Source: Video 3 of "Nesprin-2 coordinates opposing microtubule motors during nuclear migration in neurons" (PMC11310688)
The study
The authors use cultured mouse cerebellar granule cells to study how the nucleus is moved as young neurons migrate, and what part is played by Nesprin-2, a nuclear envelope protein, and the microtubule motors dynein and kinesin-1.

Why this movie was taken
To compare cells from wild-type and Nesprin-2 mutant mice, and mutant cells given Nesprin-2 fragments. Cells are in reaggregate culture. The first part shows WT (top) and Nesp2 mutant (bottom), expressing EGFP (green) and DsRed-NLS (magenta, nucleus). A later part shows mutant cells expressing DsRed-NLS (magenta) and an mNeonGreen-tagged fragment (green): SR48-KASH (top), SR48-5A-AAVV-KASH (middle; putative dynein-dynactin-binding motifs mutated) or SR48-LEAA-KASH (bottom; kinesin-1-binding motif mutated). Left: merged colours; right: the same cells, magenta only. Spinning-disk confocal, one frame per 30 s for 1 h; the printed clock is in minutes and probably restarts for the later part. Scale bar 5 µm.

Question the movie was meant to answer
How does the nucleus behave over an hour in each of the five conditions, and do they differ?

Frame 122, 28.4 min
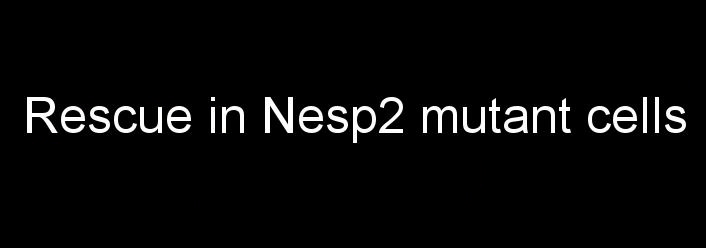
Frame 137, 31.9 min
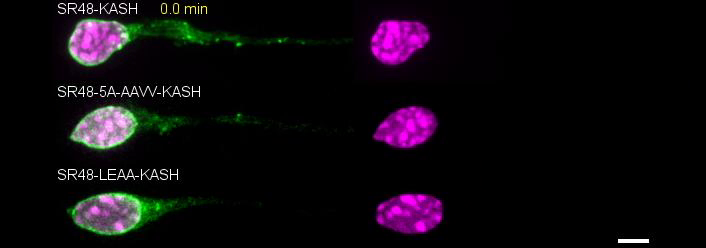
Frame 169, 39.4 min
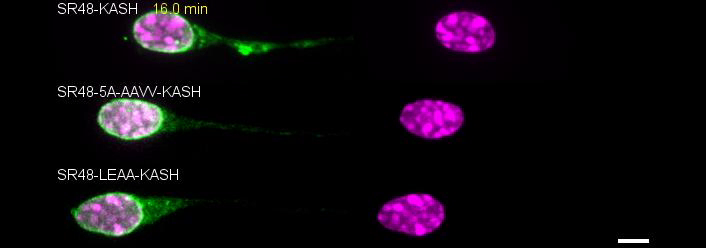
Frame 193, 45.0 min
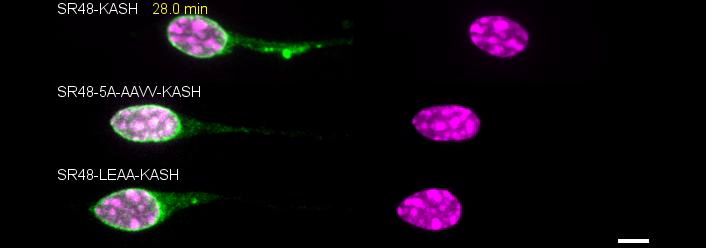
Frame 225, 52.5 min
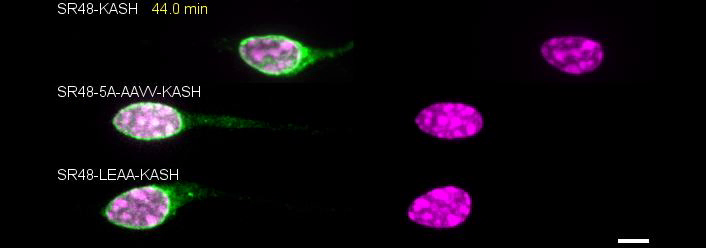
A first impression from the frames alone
A compact Nesprin-fragment focus ahead of the nucleus forms only with the intact fragment, and the nucleus catches up with it. Seen: in the SR48-KASH cell, several very bright mNeonGreen spots gather in the leading-process swelling from about 5 min on the printed clock. They split and re-merge, sit a few micrometres ahead of the nucleus, and by 38 min blend into the dense signal at the nuclear front. The dynein-site mutant shows only diffuse or finely speckled signal there, and the LEAA cell one or two weak dots close to the nucleus. Established: KASH proteins also reside in ER continuous with the outer nuclear membrane, and dynein can gather membrane at microtubule minus ends. Inference: the focus may be ER or envelope membrane gathered by motors near the centrosome. The fragment would then act on membrane ahead of the nucleus as well as on the envelope, perhaps linking the two. Expression level could also explain the difference.

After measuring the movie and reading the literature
Bright clump ahead of nucleus, probably ordinary
In one of the two rescued neurons that could be examined, bright spots of a nuclear-envelope protein fragment gather ahead of the nucleus and are then overtaken by it, probably because they mark organelles that normally sit there, although no organelle marker was used to test this.

What cannot be tested comes first: no centrosome, Golgi or ER marker accompanies this fragment, expression is not matched, and no other movie shows it. Cause and identity are therefore inference.

What is seen, in one cell: the SR48-KASH fragment is not confined to the nuclear envelope. Bright spots in the leading-process swelling reach 1.85 times the cell's nuclear rim between 5 and 38 min, split and re-merge, and are overtaken by the nucleus. They do not arise at 5 min: about three strong spots per frame are there at the start, about 16 um ahead, and they draw together without a rise in total extranuclear signal. The focus then lies a median 9-9.5 um ahead. At 33-39 min the nucleus advances onto a nearly stationary focus, and the front rim brightens from 134 to 195, by overlap or merging.

The count goes against the title. The strong focus is present in 1 of 2 SR48-KASH cells: Fig. 3F shows a different cell, by its trajectory, with only faint speckle. One LEAA cell has a smaller focus, 1.16-1.31 times rim, for most of the hour; one dynein-site cell has none, even with a detached swelling. That order would fit a need for dynein binding, as LEAA still binds dynein. Against it, LEAA without kinesin should focus most but does not, and SR48-driven cargo stays dispersed where BicD2 cargo gathers.

Video 1 cuts both ways. A KLC1-TPR cell has similar spots without any Nesprin fragment, but four other cells do not, so such spots are neither unique nor general. The EGFP cell there has a swelling ahead that the nucleus reaches without any focus, so catching up needs no focus. Distance to the focus did not predict nuclear speed, though one cell is weak evidence.

The likeliest account, about 55%, is that the fragment labels the organelle cluster around the centrosome. The nearest opened paper, PMC4289176, shows Golgi entering the dilation before the nucleus in granule neurons. PMC8139857 places a Nesprin orthologue on ER, and mutant centrosomes lie far from the nucleus. This does not explain the unfocused dynein-site cell. Aggregates (25%) and motor-made focusing (20%) remain open.

The paper does not mention the focus in the passages read. What is left as new is small: a Nesprin-2 fragment in such a place, in one cell. Scoring foci in the authors' existing 36-45 cells per construct would settle whether it depends on the motor sites.

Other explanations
1) Motor-dependent gathering of fragment-bearing membrane, needing the dynein sites, about 20%. FOR: order intact > LEAA > 5A; LEAA still binds dynein-dynactin-BicD2 (text); 5A stays diffuse in a detached swelling; BicD2 gathers cargo in one cluster at the MTOC (V8 x-spread 0.8 um; Fig. 6B, S5A). AGAINST: 1 of 2 SR48-KASH cells lacks the focus; SR48 cargo stays dispersed (V8 x-spread about 8 um, 5 clusters; Fig. 6C); LEAA, without kinesin pull, should focus most but focuses less.
2) Overexpression aggregates or degradative bodies, about 25%. FOR: rounded bodies that split and merge; similar spots in the KLC1-TPR cell (median 3.8 um ahead, contrast >0.5 of nuclear level in 95% of frames); variable between SR48-KASH cells. AGAINST: displayed rim medians are similar across the three rows (about 120-160), though scaling is unknown; spots appear in only 1 of 5 V1 cells, so they are not general; KLC1-TPR is a motor-binding domain, not a neutral control.
3) Image artefact: effectively excluded; spots persist and move smoothly.
4) Focus pulls the nucleus: not supported, but one cell is weak evidence.

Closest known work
Nearest, opened (passages): PMC4289176: Golgi enters the leading-process dilation before the nucleus in migrating cerebellar granule neurons. Same cell type, place and order; differs in using a Golgi marker and no Nesprin fragment. Left as new: only that a Nesprin-2 fragment can appear in a like-placed focus, in 1 of 2 cells.
PMC7362644 (opened, passages): centrosome enters the dilation, nucleus catches up; BicD2 binds Nesprin-2; cortical neurons.
PMC8139857 (opened, passages): ANC-1, a Nesprin-1/2 orthologue, on ER membrane beyond the envelope; worm hypodermis.
PMC11310688 (source, opened): BicD2 cargo gathers at MTOC, SR48 cargo disperses.
PMC10022797 (opened, references only returned): no match found. PMC7940470 (abstract only): nesprin-2/KIF20A in Golgi dispersal, a lead. PMC9670326 (Goncalves 2020): not open, unchecked.

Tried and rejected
Saturation or artefact as the source (rejected). New formation at 5 min (rejected). Exclusive to the intact fragment (rejected as stated: LEAA focus). Required with the intact fragment (rejected: Fig. 3F cell). Distance predicting the next jump (no correlation). 5A lacking a focus only for want of a detached swelling (rejected). Spots general to any overexpressed protein (not supported: 1 of 5 V1 cells). The automatic contrast score in a check was also high for p150-CC1 (0.89) and Kif5B-tail (1.73), but a check shows no compact spots there: it picked cytoplasm beside the nucleus or the bright process, so the score alone is unreliable and the KLC1-TPR value rests on being seen in a check. First script failed.

